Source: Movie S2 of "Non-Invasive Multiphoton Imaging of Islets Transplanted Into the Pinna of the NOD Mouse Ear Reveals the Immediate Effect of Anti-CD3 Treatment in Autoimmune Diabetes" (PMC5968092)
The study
The authors graft pancreatic islets into a skin pocket in the pinna (outer ear) of mice and image them through the intact skin of the anaesthetised animal, to follow immune cells in autoimmune diabetes and test the effect of an anti-CD3 antibody.

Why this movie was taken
It is part of the basic description of the method, with no antibody given. Islets from NOD-scid donors were grafted into a diabetes-prone NOD-hCD2-GFP recipient; the text describes imaging 10 days later. T cells are green (GFP), blood vessels red (injected quantum dots), collagen blue (second harmonic signal). The islet itself carries no label. Single panel, 30 frames; the printed clock runs from 0 to 17 min 26 s, about 36 s per frame if evenly spaced (the caption says 16 min). Scale bar 100 µm.

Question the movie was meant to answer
Can individual T cells be seen and tracked at an islet graft in the intact ear, and how are they distributed and how do they move?

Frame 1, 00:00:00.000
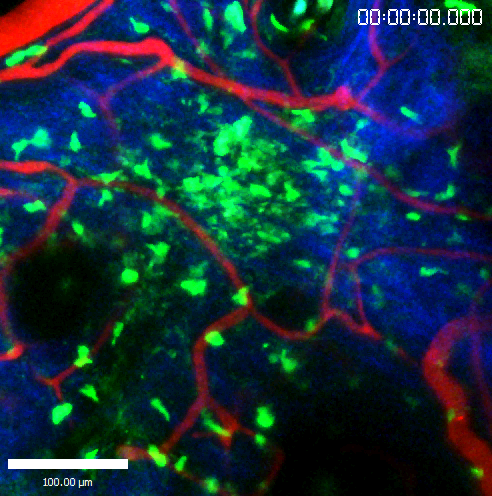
This is an autoimmune encounter staged in the ear skin of a living mouse. Islet beta cells carry the antigens that diabetogenic NOD T cells recognise, and these T cells normally reach their target by leaving blood vessels, crawling through the tissue and pausing where they meet antigen on presenting cells. The NOD-scid donor lacks mature T cells, so the GFP-positive cells should be the recipient's own; because donor and host share the NOD background, their attack should be mainly autoimmune rather than a response to foreign tissue. The movie asks where these cells gather and whether they move or stay.

T cells have already infiltrated the tissue. They crowd into a patch roughly 100 µm across, probably the unlabelled islet or its edge, while others are scattered through the collagen-rich dermis and beside vessels. Many are elongated or irregular, as crawling T cells often are, though one frame cannot show movement. The weaker, grainy signal between them could be T cells out of focus, cell fragments or islet autofluorescence. Quantum dots fill the branching vessels, so blood supply reaches the area, but few vessels are visible inside the patch at this depth. The round, collagen-poor gaps are probably hair follicles or glands.

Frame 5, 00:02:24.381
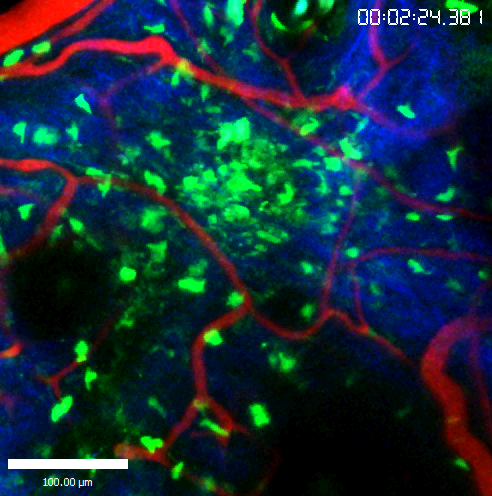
The T cells are alive and crawling, but not all alike. Against a vessel network that holds its position, one cell at the patch's edge travels about 13 µm along a nearby capillary, roughly 5 µm/min, stretching as it goes, and another in the collagen-rich dermis covers a similar distance. Crawling T cells usually push an actin-rich front forward while myosin contracts the rear, which would explain this shape change with movement. Two cells beside the large vessel, first seen as one elongated body, have separated; they were probably touching, as division would be an unlikely coincidence.

Others stay put: the bright clump in the patch and several rounded cells barely move. Within the patch, one cell slides about 10 µm against its neighbours while another curls into a crescent with little net travel. The slow cells may be held by antigen contacts, though crowding or retention signals could also restrain them. The patch neither spreads nor empties, so local rearrangement dominates.

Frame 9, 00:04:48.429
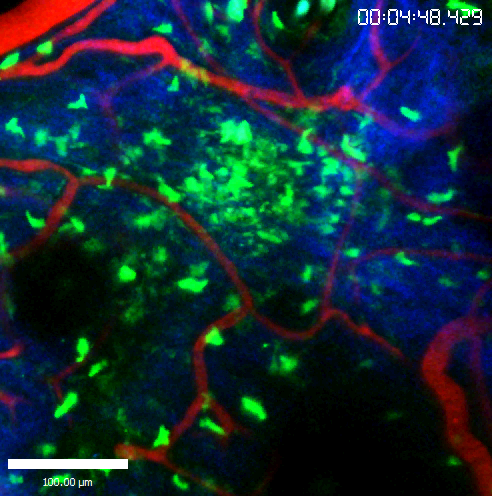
The T cells keep patrolling individually, with no shared direction, and one is now heading into the patch. Between the large vessel and the patch, a T cell squeezes past the thin capillary that borders the patch: its body shifts about 13 µm, from the capillary's outer side to the patch side, while a thin tail still lies over the vessel. The flat view cannot say whether it passes above or below. Across the patch, another T cell follows a different capillary for about 15 µm toward it (about 6 µm/min), so vessels may serve as tracks, as in the diabetic pancreas (PMC5990596). A neighbour shifts its body from one side of that capillary to the other, trailing a tail, and a third moves about 11 µm in the dermis as it stretches from wedge to crescent. This slow crawling rules out free carriage in blood.

Motility and travel are separable: a dermal cell recasts itself from wedge to L-shape almost in place, probably probing its surroundings. A blurred cluster resolves into two cells moving apart, more likely overlapping neighbours than a division. The patch's bright clump and several rounded cells outside it remain parked, so arrest is not unique to the patch and cannot alone indicate islet antigen recognition.

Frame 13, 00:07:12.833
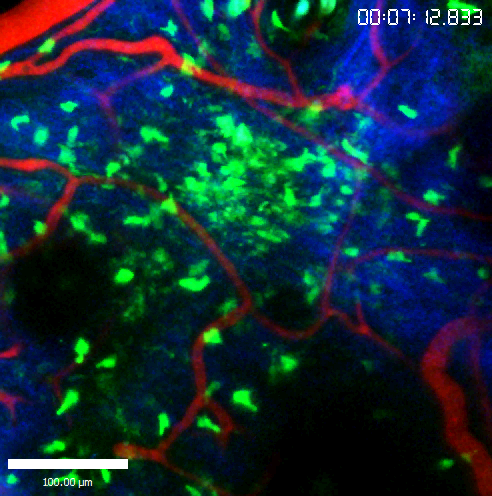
The T cells are alternating between crawling and stopping, while others pass by or creep along vessels. The cell that had crossed the border capillary reaches the patch's margin, draws in its tail and merges in outline with a T cell already there, so the patch can recruit neighbours from the surrounding tissue. On the patch's other side, the capillary-following cell shifts another 11 µm or so, first stretching, then compacting into a wedge over the vessel. Its neighbour pulls back the stalk that crossed this capillary, leaving a small GFP-positive piece on the far side, either shed or a second, flattened cell. A comma-shaped cell rounds up over the adjacent branch. Extension then compaction fits front protrusion and rear contraction.

GFP-positive streaks flash for a single frame over the capillary and the widest vessel, probably blood-borne T cells sweeping past. In contrast, a dim body creeps about 15 µm along that wide vessel (6 µm/min), too slow for free flow, so it is crawling on one face of its wall. Over the large vessel near the patch, a hazy cell brightens almost in place, probably rising into focus.

Other dermal cells move 8–12 µm, and two come to touch in a V, perhaps by chance. The patch's bright clump has loosened into distinguishable lobes, so its cells are confined rather than immobile.

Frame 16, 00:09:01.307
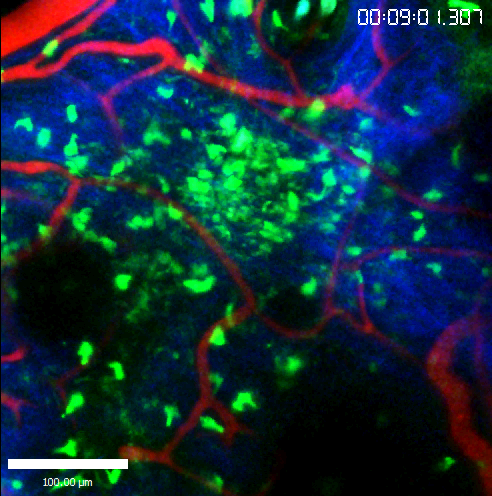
The T cells spend this interval mostly turning and probing rather than travelling. One dermal cell below the patch swings its long axis through about a right angle, bending into a hook before stretching in a new direction, with only about 6 µm of net travel. Its neighbour withdraws a tail and broadens into several lobes. These changes suggest that competing actin-rich fronts take turns before one sets the direction. The tissue itself jolts, vessels shifting by up to 4 µm by different amounts across the field as deeper or shallower ones come into view, so small shared shifts and sudden brightening are not migration.

The two cells that met in a V have separated after about 3 minutes, so their contact fits a chance encounter better than a stable partnership. Along one capillary, a wedge-shaped cell stays put, another stretches thinly across the vessel and a third creeps about 7 µm alongside it, so vessel contact does not impose one behaviour. The dim body over the wide vessel keeps creeping along it, about 13 µm at 6 to 7 µm/min. At the patch's margin, the recruited cell and its partner, still one outline, extend inward together. Other patch cells change shape and shuffle, but the patch keeps its extent, continuing to favour confinement over arrest.

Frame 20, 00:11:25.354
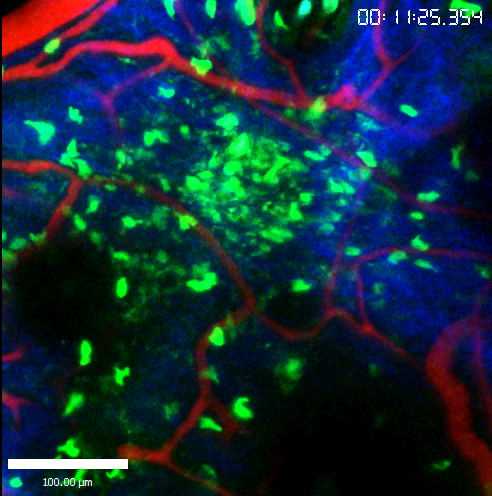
The T cells keep crawling and changing partners, with capillaries still guiding some of them. Along the capillary bordering the patch, one cell advances steadily for about 13 µm (5 to 6 µm/min). It stays on the vessel and skirts the patch instead of turning in, so perivascular guidance need not deliver cells to the presumed islet. Another crawls about 15 µm along the margin of the collagen-poor gap, while two right of the patch close in on a capillary from opposite sides.

In the collagen-rich dermis, one T cell stretches until it joins its neighbour as a single outline; whether they truly adhere or just overlap is unclear. Conversely, a body near the gap resolves into two cells about 19 µm apart, probably overlapping cells parting. Below the patch, one cell curls into a crescent almost in place, and a vessel-side cell barely moves.

The patch trades places within itself. The bright clump splits: one cell slides about 8 µm deeper into the crowd while its partner stays at the rim, a clear gap opening between them. At the opposite margin, the recruited cell and its companion part into two elongated bodies. The patch's extent barely changes, still consistent with confinement.

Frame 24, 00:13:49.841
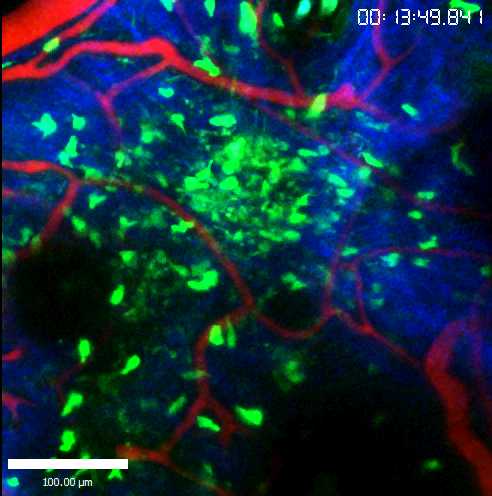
The T cells switch from probing to committed crawling, and capillaries act as places to cross as well as tracks. Below the patch, a many-lobed dermal cell folds into a crescent, then straightens and travels about 13 µm (5 to 6 µm/min), as if one actin-rich front had won over its rivals. The cell that had curled in place also unfurls into a wedge and shifts about 10 µm.

Along the same capillary, one cell passes from one side to the other as a thin band, while its bright neighbour stays put. Beside that neighbour, a dim cell overlying the vessel draws out into the tissue as a slender body. This could be extravasation, but a perivascular cell crawling out from above or below the vessel would look the same. In infiltrated NOD islets, leaving a vessel took about an hour from arrest (PMC6365440), so this short view could catch only part of it. The cell skirting the patch stops advancing and leans off its capillary, away from the patch.

Patch cells again reshuffle without dispersing, still favouring local retention.

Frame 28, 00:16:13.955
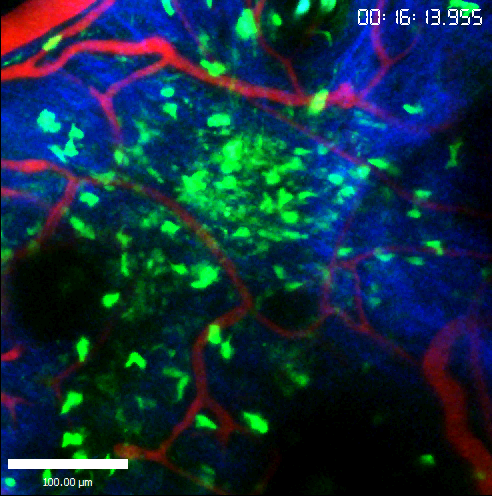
T cells are leaving the capillaries for the surrounding tissue, so contact with a vessel can be temporary. The cell that had skirted the patch lets go of its capillary and crawls about 10 µm away from both vessel and patch, so closeness to the presumed islet does not ensure entry. Below it, the slender cell I described leaving a vessel moves about 9 µm into the tissue, its bulk ahead and a thin tail pointing back, while its bright neighbour stays put. The tail fits a rear that releases late, but its starting side of the vessel wall remains unresolved. The band-like cell also clears the capillary, travelling about 12 µm (5 µm/min) until it touches or overlaps another.

Probing continues elsewhere: one dermal cell forks into an inverted V with little net travel, probably from two competing fronts. Patch cells change shape and neighbours within the same boundary, again suggesting local confinement without complete arrest.

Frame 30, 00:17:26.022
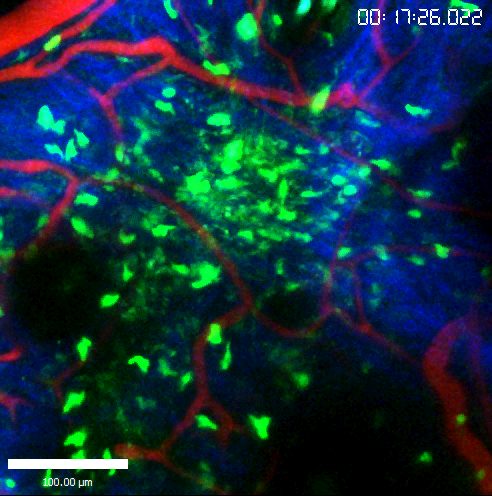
T cells may still be arriving by blood while those in the tissue keep crawling. A compact GFP-positive cell, about 8 µm across, appears over the wide vessel farthest from the patch, where none was visible 36 s earlier. Crawling at 5 to 6 µm/min would cover only 3 to 4 µm in that time, and the nearest separate dermal cell remains in place, so this is probably a blood-borne cell. Its round outline, unlike the streaks that flashed over vessels earlier, suggests slowing or attachment to endothelium. One frame cannot prove arrest, and entry from another depth remains possible. Another GFP-positive body further along this vessel stays nearly in place, so some cells do linger there.

The slender cell that left its capillary stretches thinner and advances about 8 µm, while its bright neighbour stays put. The band-like cell and its partner now appear as two bodies about 16 µm apart, so their contact or overlap was brief. Near the patch, one thin cell contracts into a compact body.

Patch cells reshape again within the same boundary. Over 17 minutes, that favours local retention with continuing motility and some exchange at the margins, though the cause, antigen or otherwise, remains unresolved.

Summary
Host T cells reach a graft through blood vessels, then crawl by cycles of front protrusion and rear contraction, stopping where antigen, crowding or retention signals hold them. Here infiltration was already established at 00:00: T cells crowded a patch about 100 µm across, presumably the unlabelled islet or its edge, and others occupied collagen-rich dermis and vessel surroundings. Outside the patch, active cells often travelled 4–7 µm/min, without a shared direction. They alternated travel with turning and probing, most plainly around 09:01. Some followed capillaries (04:48, 11:25), others crossed or left them (13:49, 16:13), and a few barely moved throughout. Within the patch, cells reshaped and shuffled, yet its boundary neither spread nor emptied, which favours local retention over complete arrest. It was not sealed: one T cell passed a bordering capillary (04:48) and joined the margin (07:12), and a bright clump split, one cell remaining at the rim (11:25). GFP-positive streaks flashed over vessels for single frames (between 04:48 and 07:12), probably cells carried by blood; the compact cell at 17:26 may be another, slowing. No islet destruction can be judged.

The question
The movie answers this partly. Individual T cells are clearly visible through intact ear skin, and isolated dermal cells can be followed over several minutes (04:48, 09:01, 13:49, 17:26). T cells are densest in the patch and sparser in the surrounding dermis and along vessels, a pattern present from 00:00 to 17:26. Their movement is mixed: crawling, probing, vessel-associated travel and prolonged stopping outside, and confined shuffling inside. In a mouse model of diabetes, CXCR3 slows and confines CD8 T cells within islets (PMC5990596); this movie cannot test that. Tracking fails in the crowded patch, where cells overlap. Sampling every 36 s in a flat view, with a jolt of the tissue just before 09:01, leaves some identities uncertain. Because the islet is unlabelled, the movie cannot establish whether T cells are inside it or recognising its antigens.

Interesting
1. One dermal cell below the patch seems to wander at least 45–50 µm yet finish within about 10 µm of its start (compare 00:00, 09:01 and 17:26). It may be searching locally or be tethered by cues. I am moderately sure of the path but unsure of the cause. Longer three-dimensional tracks, with chemokine-receptor blockade, would test this.

2. A T cell at a capillary bend below the patch holds its place for all 17 minutes while neighbours leave. It could be engaging a perivascular antigen-presenting cell. Its persistence is fairly certain, its partner a guess. Labelled CD11c-positive cells and a T-cell calcium reporter would test this.

3. A dim GFP-positive body creeps nearly 30 µm along the wide vessel farthest from the patch at 6 to 7 µm/min (about 04:12 to 08:25), while streaks flash over the same vessel. It may be crawling inside the lumen against flow forces or along the outer wall. I am fairly sure of the movement, unsure of the side. Endothelial labelling, finer depth sections and integrin blockade would distinguish these.

